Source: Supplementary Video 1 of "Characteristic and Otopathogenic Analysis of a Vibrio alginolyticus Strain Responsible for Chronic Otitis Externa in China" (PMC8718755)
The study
The authors characterise the bacterial isolate and test what medium conditioned by it (bacterial supernatant) does to cultured ear cells, including keratinocytes grown from the tympanic membrane (eardrum) of 3-day-old Sprague-Dawley rats.

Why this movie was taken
It is the untreated control of a wound-healing migration assay. Keratinocytes were grown to confluence in the two wells of a culture insert; removing the insert left a cell-free gap between two cell sheets. The cells were then kept in fresh medium without bacterial supernatant. Single-panel phase-contrast view, 4x objective, no fluorescent markers. Images were taken at about 1-h intervals over 24 h; the yellow clock (h:min:s) runs from 0:00:00 to 23:50:58. Scale bar 1000 µm. A separate movie shows cells given the supernatant.

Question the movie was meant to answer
How do the keratinocyte sheets and the gap between them behave over about 24 h in normal medium, as a baseline for calculating repair rates?

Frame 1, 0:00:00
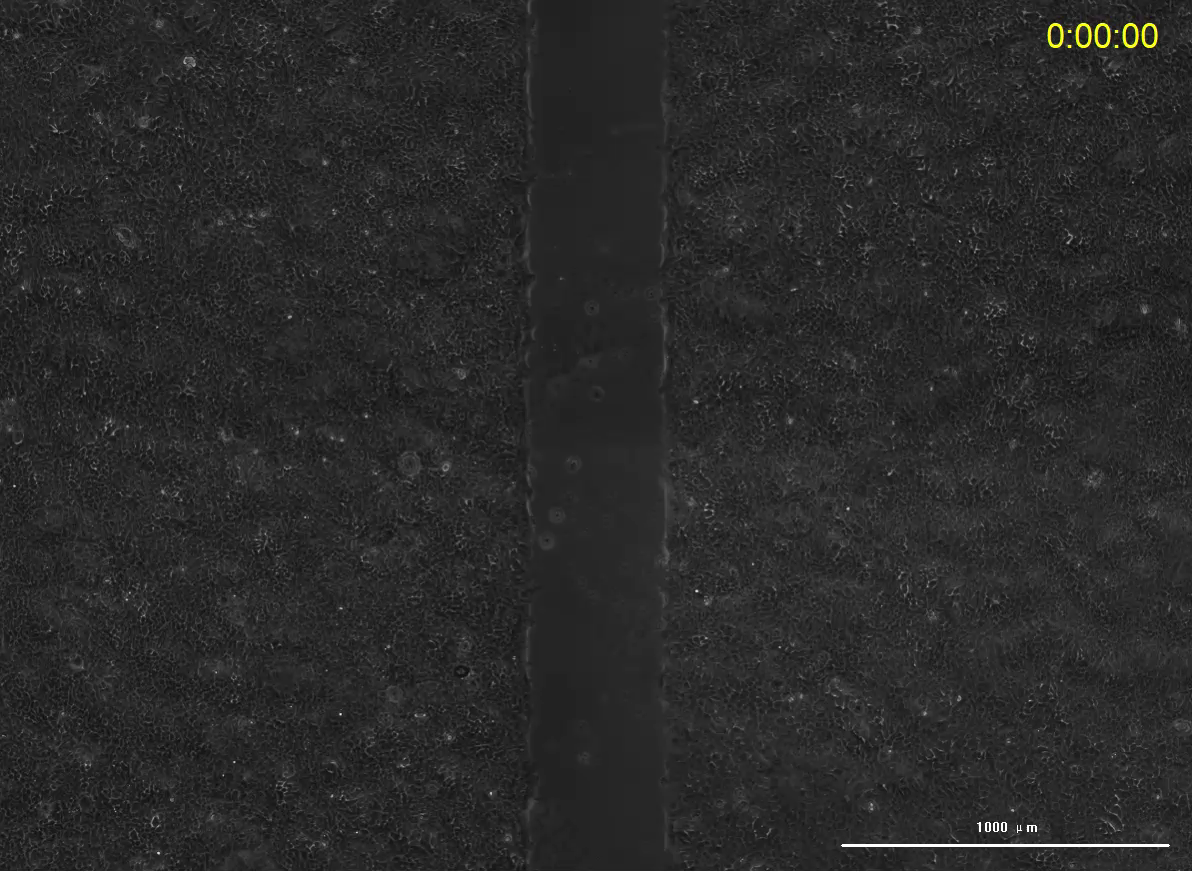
Two confluent sheets of eardrum keratinocytes face each other across a cell-free gap, each now with a newly exposed free edge. Keratinocytes form the outer epithelium of the tympanic membrane, where in the living animal they migrate outward continually and lead the closure of perforations. In other epithelial sheets, loss of neighbours on one side releases contact inhibition: edge cells polarise through Rac-driven actin, extend lamellipodia and grip the substrate through integrins, while cadherin and desmosome junctions transmit the pull to rows behind. Division can add cells, but usually more slowly. Lifting an insert, unlike scratching, mostly spares the edge cells, so the main stimulus should be free space rather than injury. This untreated control asks how fast that response closes the gap, setting the baseline for the supernatant test.

At time zero migration has not visibly begun. The margins are nearly straight and parallel, still moulded by the insert wall, and about 0.4 mm apart, so each sheet would need to advance roughly 0.2 mm. The cells behind are small and tightly packed in a cobblestone, with no obvious protrusions resolved at 4x. The few round bodies in the gap look ringed and blurred, so they are probably debris or loose cells lying out of the cells' focal plane, not migrants.

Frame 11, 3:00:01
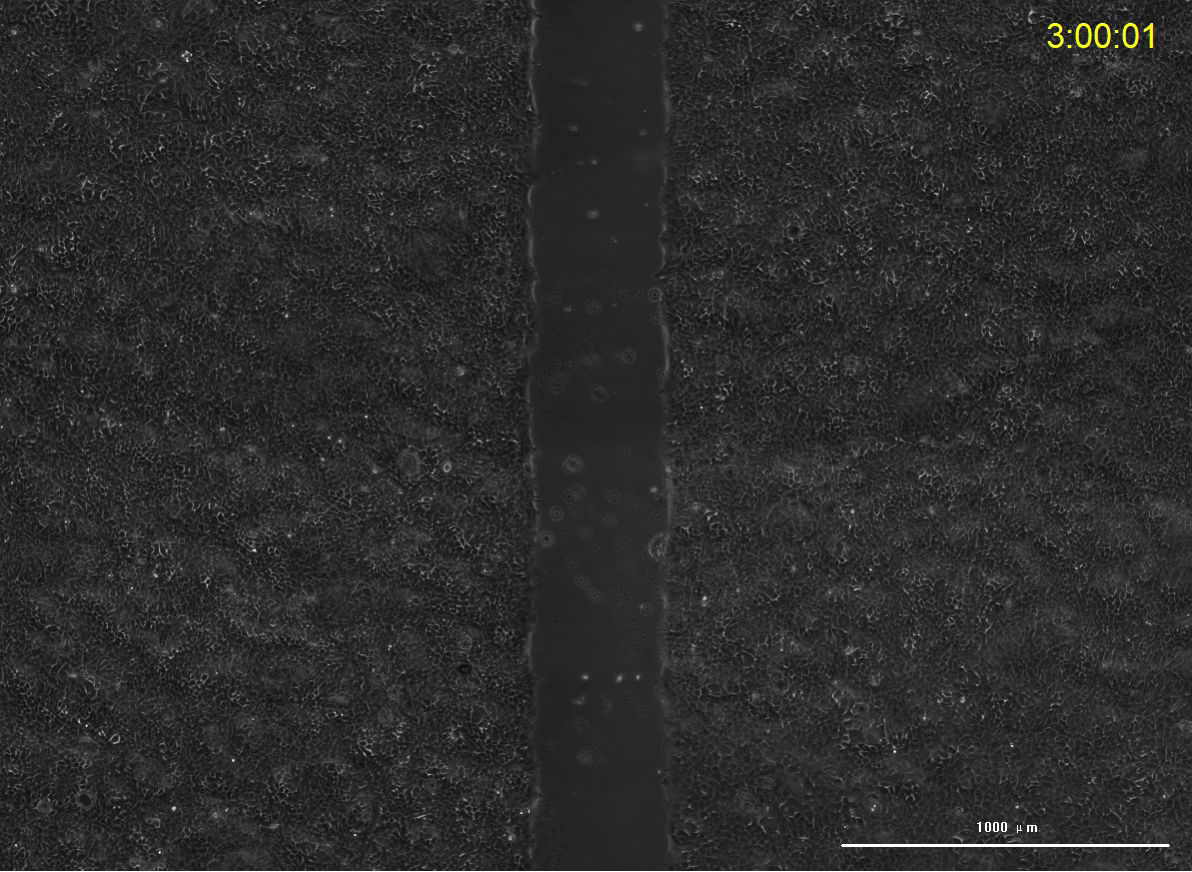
The sheets are off to a slow start: three hours after gaining free space, the keratinocytes have begun to creep inward and the gap has lost only about 20-25 µm, from 0.40 to roughly 0.38 mm. The picture is joined from tiles, and one half is displaced outward by about 10 µm here, which makes the gap look almost unchanged. Allowing for that, the cells within about 0.2 mm of each edge have shifted some 8-12 µm toward the gap, those 0.2-0.35 mm back about half as much, and those beyond 0.35 mm almost nothing. The movement is therefore shared by many rows from the outset instead of being confined to the edge cells.

In other epithelia, edge cells use this period to build lamellipodia and new adhesions, and polarity and traction then spread backward. That is probably under way here but is below what 4x can resolve. Tight packing and strong junctions may hold the front back. The margins are only slightly more scalloped, with no leader-cell fingers.

Behind the edges, the cobblestone stays continuous. More round bodies and specks lie in the gap, probably shed cells and debris. Several of the original round bodies have kept their positions, so they are probably settled; none is visibly crawling or seeding new epithelium.

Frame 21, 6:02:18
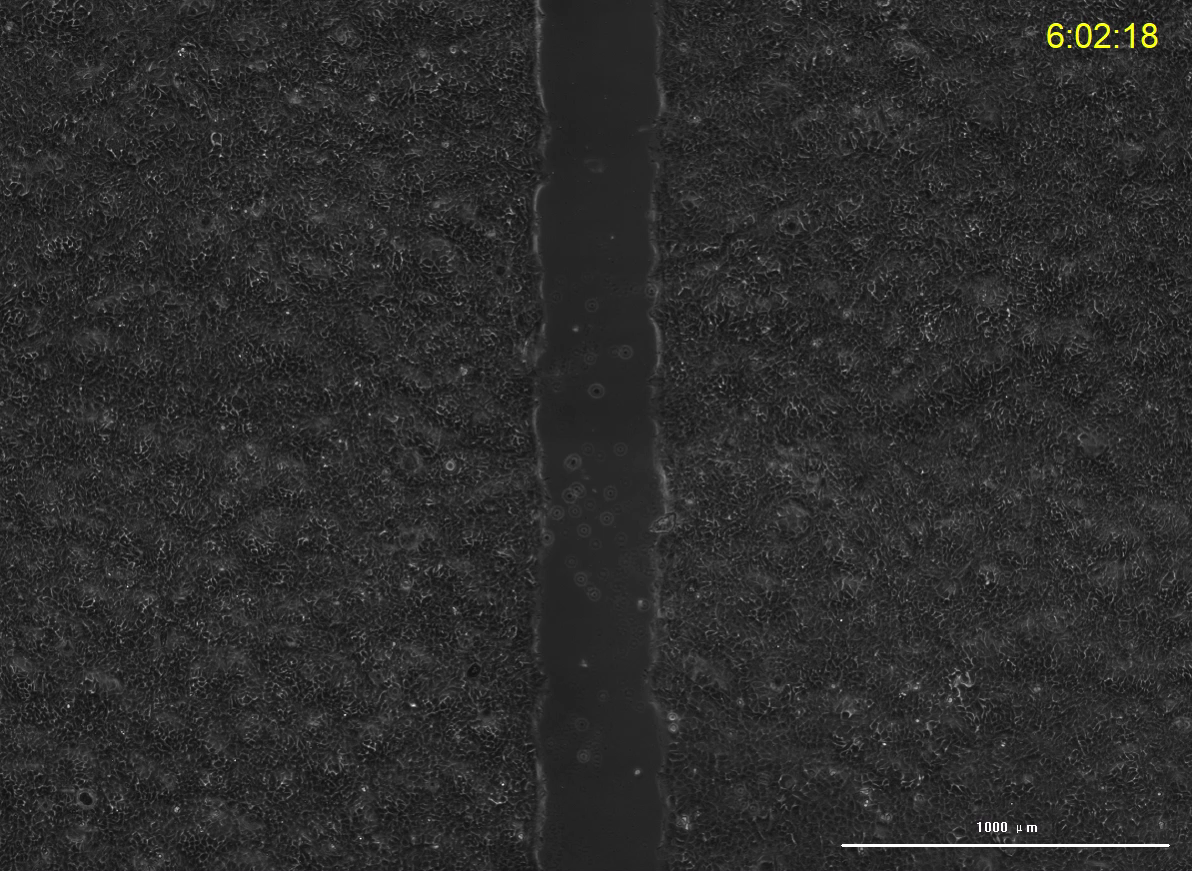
The keratinocyte sheets are now closing the gap more briskly as cohesive fronts. The gap narrows from about 0.38 to 0.35 mm, roughly 10-15 µm/h combined, against 7-9 µm/h over the first three hours. Both sheets contribute, one gaining about 25 µm and the other somewhat less, and settled round bodies that held their positions in the gap confirm that the edges themselves moved. At this pace, closure would take more than 20 further hours.

The fronts advance as shallow, broad lobes without long leader-cell fingers or detached migrants, which suggests that junctions keep neighbouring edge cells moving together. Actin-driven protrusion and integrin traction probably power the advance, but individual lamellipodia are not resolved.

Rows behind follow. In the faster sheet, cells up to 0.2 mm back move inward at about 5-6 µm/h and those 0.2-0.35 mm back at 3-4 µm/h; a dark body lodged about 0.2 mm behind that front travels nearly 30 µm with it. The opposite sheet follows at about 2-3 µm/h. The cobblestone behind stays continuous, with no obvious tears, so the sheet is probably being drawn forward and gently stretched over hundreds of micrometres rather than only at its front rows. No divisions are resolved, so the contribution of proliferation remains unknown.

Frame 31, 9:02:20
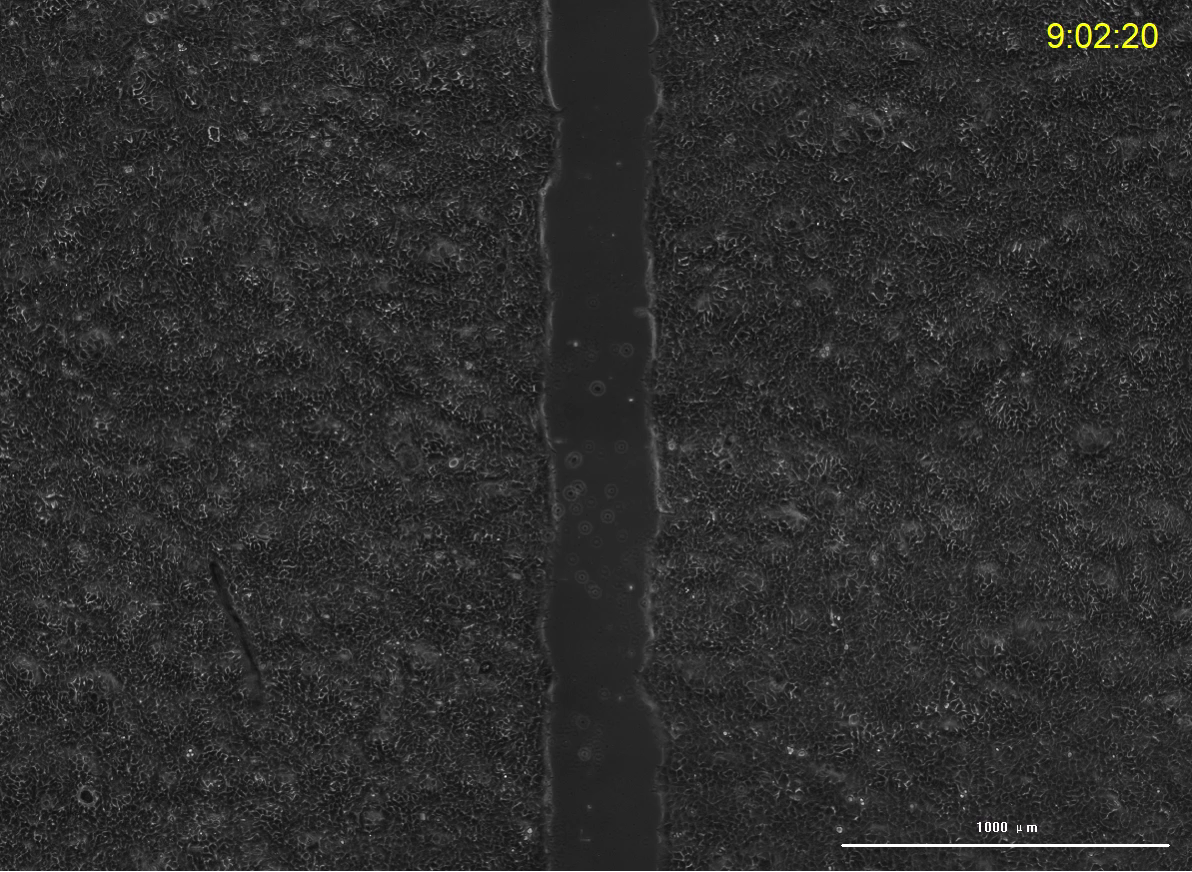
The keratinocyte sheets keep closing the gap as cohesive fronts, without much change of pace. The gap shrinks from about 0.35 to 0.31 mm, roughly 14 µm/h combined. At that rate closure would take about 22 more hours, so it would not finish within 24 h unless migration accelerates. The advance is unequal: measured against settled bodies in the gap, one front gains about 25-30 µm and the opposite one about 15-20 µm, with some stretches nearly stationary. Edge cells there may have weaker traction or be held back more by their neighbours, though I cannot tell which.

The faster sheet is moving as a deep cohort. Cells 0.1-0.2 mm behind its edge keep up with the front at about 7 µm/h, those 0.2-0.35 mm back gain about 18 µm, and those 0.35-0.6 mm back about 10 µm, while tissue around 1 mm back hardly shifts. A dark body lodged 0.2 mm behind the edge travels more than 30 µm, as far as the front itself. The slower sheet shows the same gradient with smaller displacements. Junctions probably transmit edge traction this far, or follower cells crawl actively themselves; the movement alone does not say which. The scalloped edges still move as broad lobes. The abrupt dark streak is probably a fibre, not a tear.

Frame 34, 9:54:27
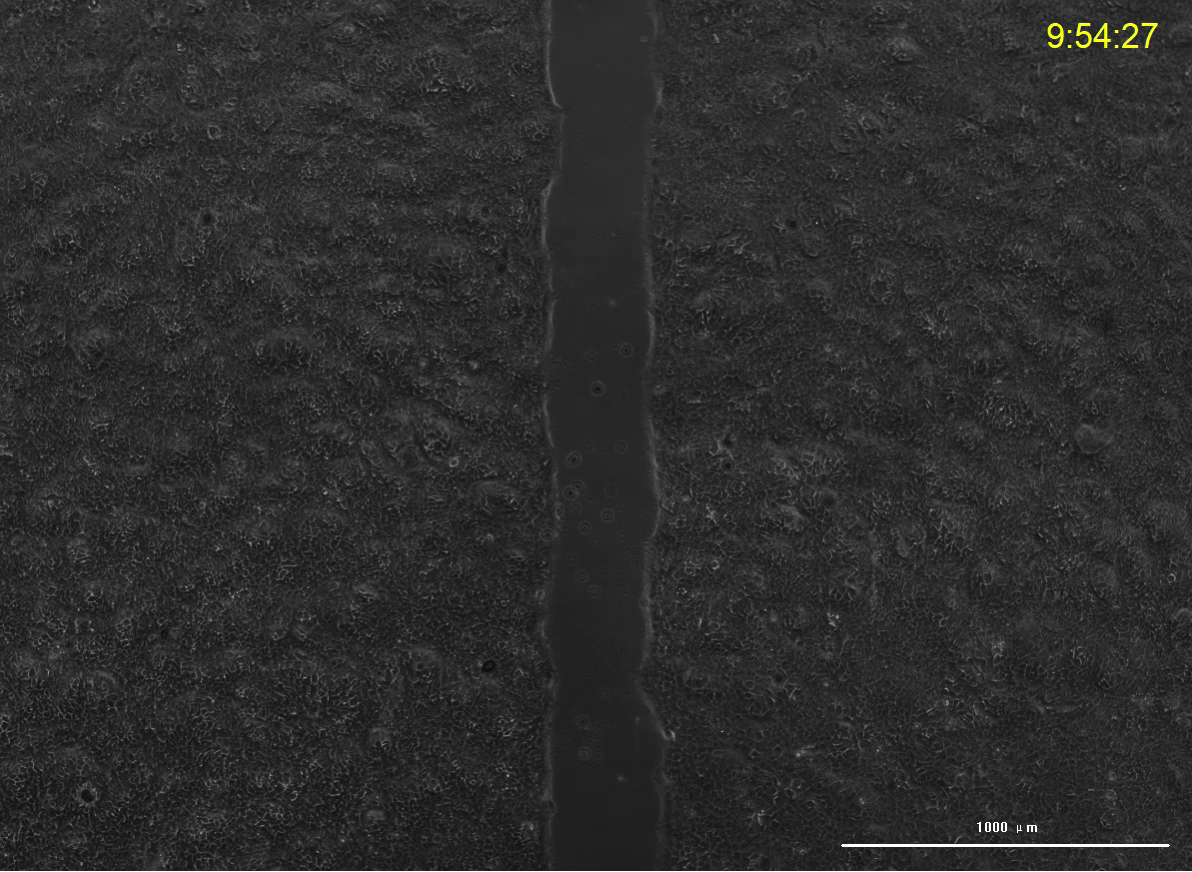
The keratinocyte fronts keep creeping inward at about the same slow pace, with no burst of migration. Over these 52 minutes the gap narrows by only about 10-20 µm, to roughly 0.29-0.30 mm, close to the limit of what can be measured. Against settled bodies that have not moved, the clearest stretches of the front that lagged earlier gain about 5-13 µm, so it has not stalled. The broad lobes persist, still without leader-cell fingers, consistent with edge traction balanced by cohesion within the sheet.

The rows behind keep following. In the faster sheet the tissue moves inward by 5-6 µm over its first 0.35 mm, about as much as the front itself, and by only about 2 µm at 0.35-0.6 mm; the other sheet moves less. The advance is therefore a shared drift that fades with distance, with little stretching close to the edge.

The softer, more rippled cobblestone is probably a focus or illumination change, so I would not read it as flattening or differentiation. The dark streak has vanished without leaving a gap or scar, strengthening the view that it was a loose fibre. Several new dark spots in the sheets could be shed cells or debris; they do not establish cell death.

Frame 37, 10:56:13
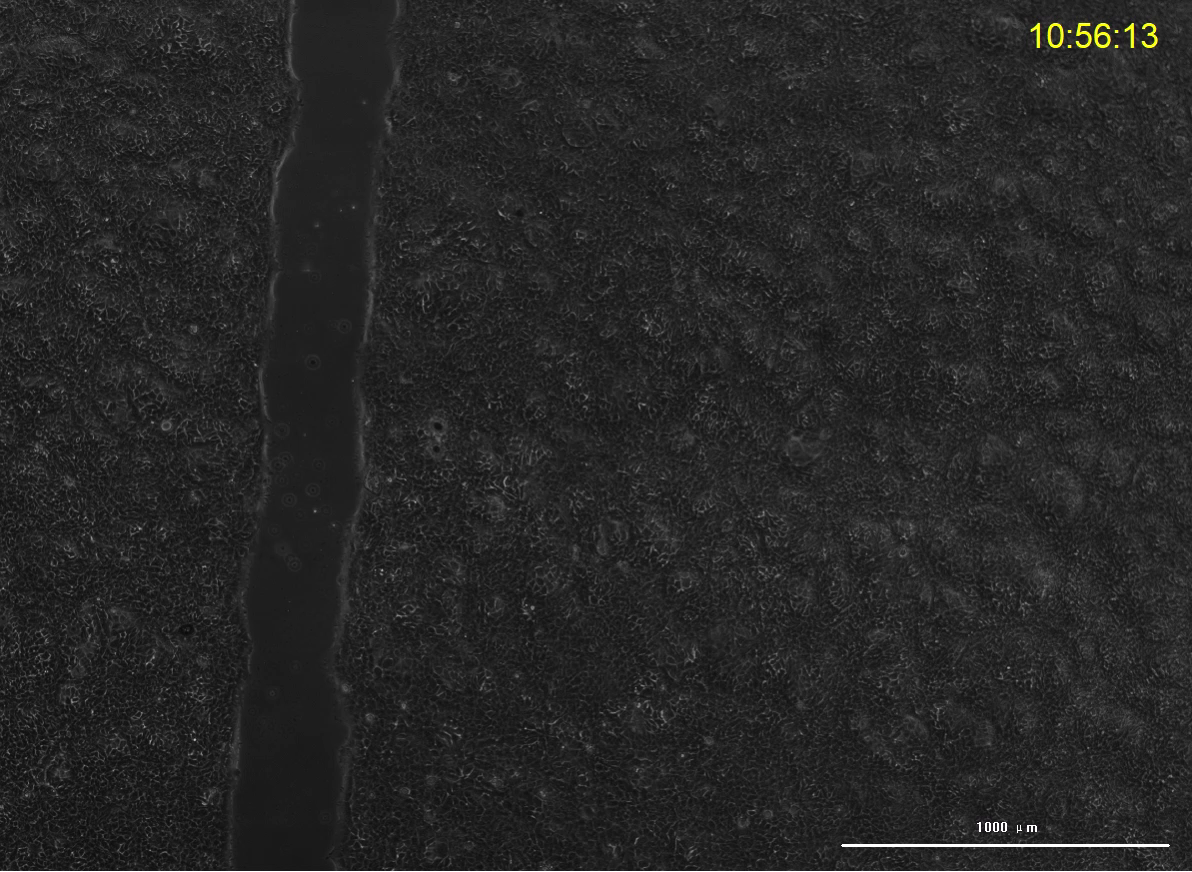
The keratinocyte fronts are still advancing only slowly. The gap narrows from about 0.29-0.30 to 0.28-0.29 mm, a change of 5-10 µm that is barely above measurement error. The large sideways jump and tilt of about 5° are not migration: the dish was moved, and the settled bodies in the gap and the landmarks in both sheets shifted together. Once that is allowed for, one sheet provides most of the gain: its front and the rows up to 0.35 mm behind it move inward about 5-7 µm together, while the opposite sheet hardly moves. A single hour across a dish movement is too uncertain to call that second sheet stalled.

The bodies kept their arrangement through the move, which strengthens the view that they are attached. Several dark spots in the sheets also persisted, so those are settled rather than drifting, though they may lie on the cells instead of riding with them. The broad lobes and continuous cobblestone survive, with no visible detachment or tearing. Strong cohesion probably still spreads the edge cells' traction over many rows. At the pace since 6 h, closure would need about 20 further hours.

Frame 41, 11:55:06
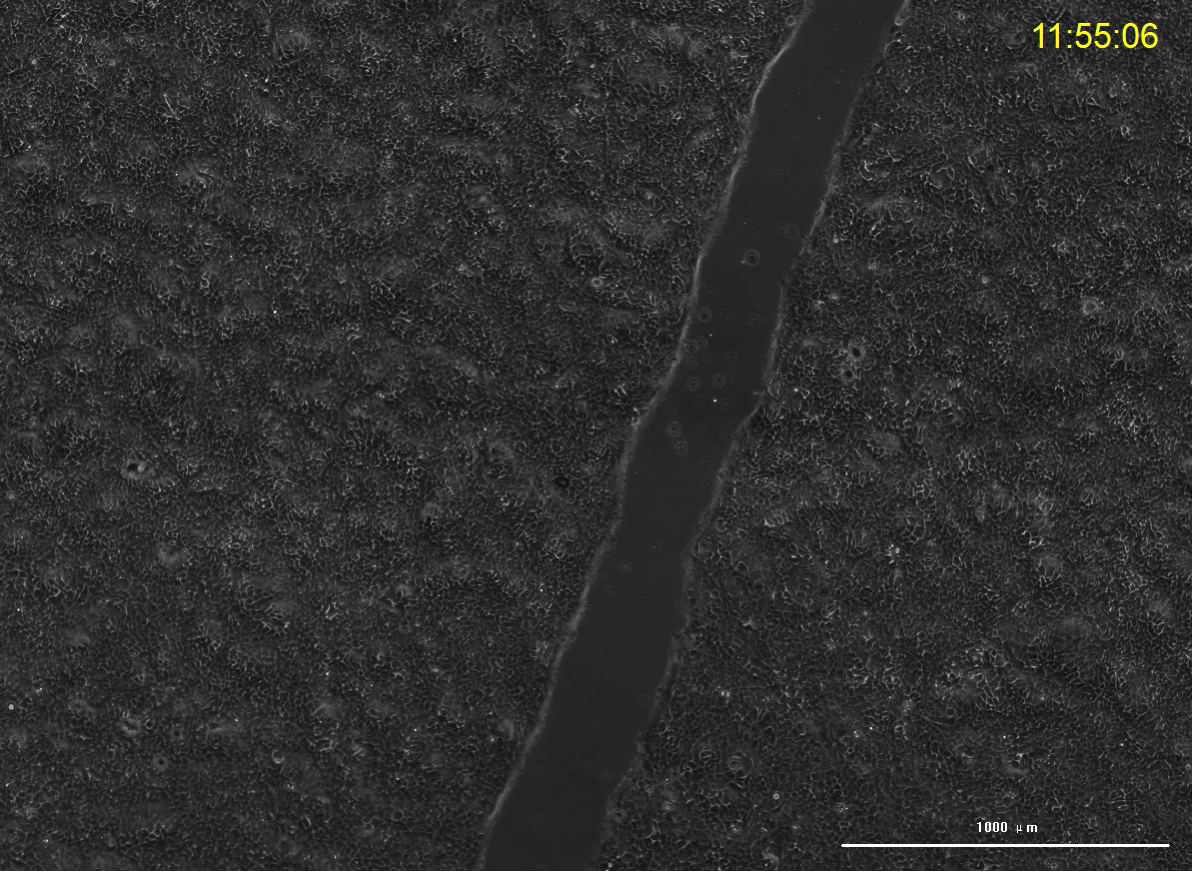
The keratinocyte sheets keep closing the gap at the same slow, cohesive pace. In the stretch that can be matched between frames, the gap narrows from about 0.28-0.29 to 0.27-0.28 mm. Measured against settled bodies, both fronts have gained perhaps 5-15 µm. The large shift and roughly 15° rotation are another dish movement, since landmarks in both sheets and the gap kept their spacing.

The faster sheet again moves as a deep cohort: its tissue shifts inward about 5-6 µm from just behind the edge to roughly 0.6 mm back, and a dark body lodged 0.2 mm behind the front advances about 9 µm. The opposite sheet shows little movement behind its edge, including a pair of dark spots there, so its small gain may come mainly from spreading of its front rows. The dish rotation leaves a few micrometres of doubt on both. More than 1 mm back, the newly visible cobblestone is continuous, with hazy patches that could be slightly raised or crowded cells, or uneven focus.

Since 6 h, closure has averaged about 12-14 µm/h combined; at that rate, roughly 0.11-0.13 mm would remain at 24 h.

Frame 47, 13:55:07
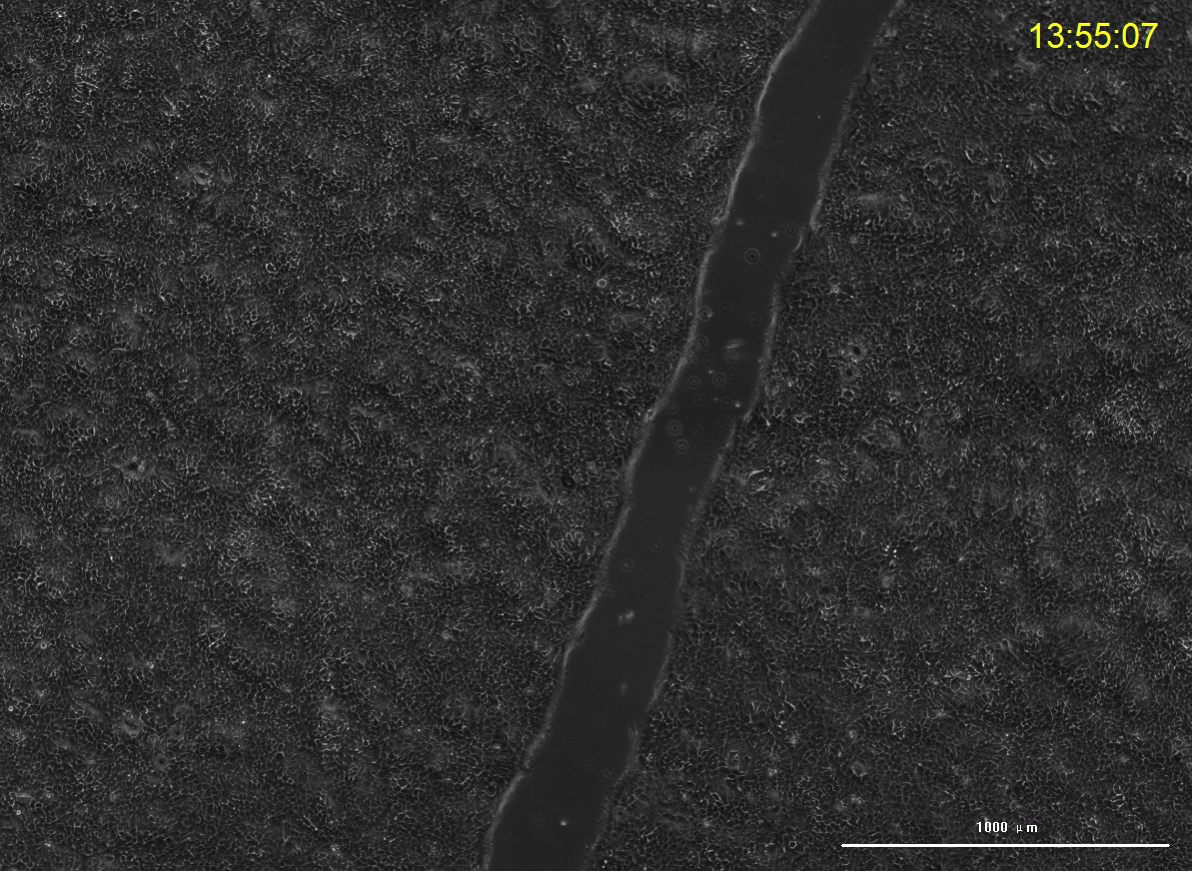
The keratinocyte fronts are advancing a little faster, and the gap narrows from about 0.27-0.28 to 0.23-0.24 mm in two hours, or 17-20 µm/h combined against 12-14 before. The increase is modest given the measurement error. The dish stayed still this time, so settled bodies in the gap give a clean reference: both fronts gain roughly 15-25 µm.

The two sheets follow their edges to different depths. In one, cells 0.1-0.2 mm behind the front move inward about 12 µm over the two hours, and those 0.2-0.35 mm back about 8 µm; a dark body and a bright round body lodged in this zone drift with them. In the other, cells close to the edge gain about 10 µm but those 0.2-0.35 mm back only 1-2 µm, so there the front rows must be spreading or rearranging over a nearly still bulk. The edge cells may now be better anchored and pulling harder, but traction and lamellipodia are not resolved. The fronts remain broad lobes without leader-cell fingers.

Several bright bodies newly appear in the gap, probably shed cells or debris; none connects to a front. At the new pace roughly 0.05 mm would remain at 24 h, less than I projected earlier.

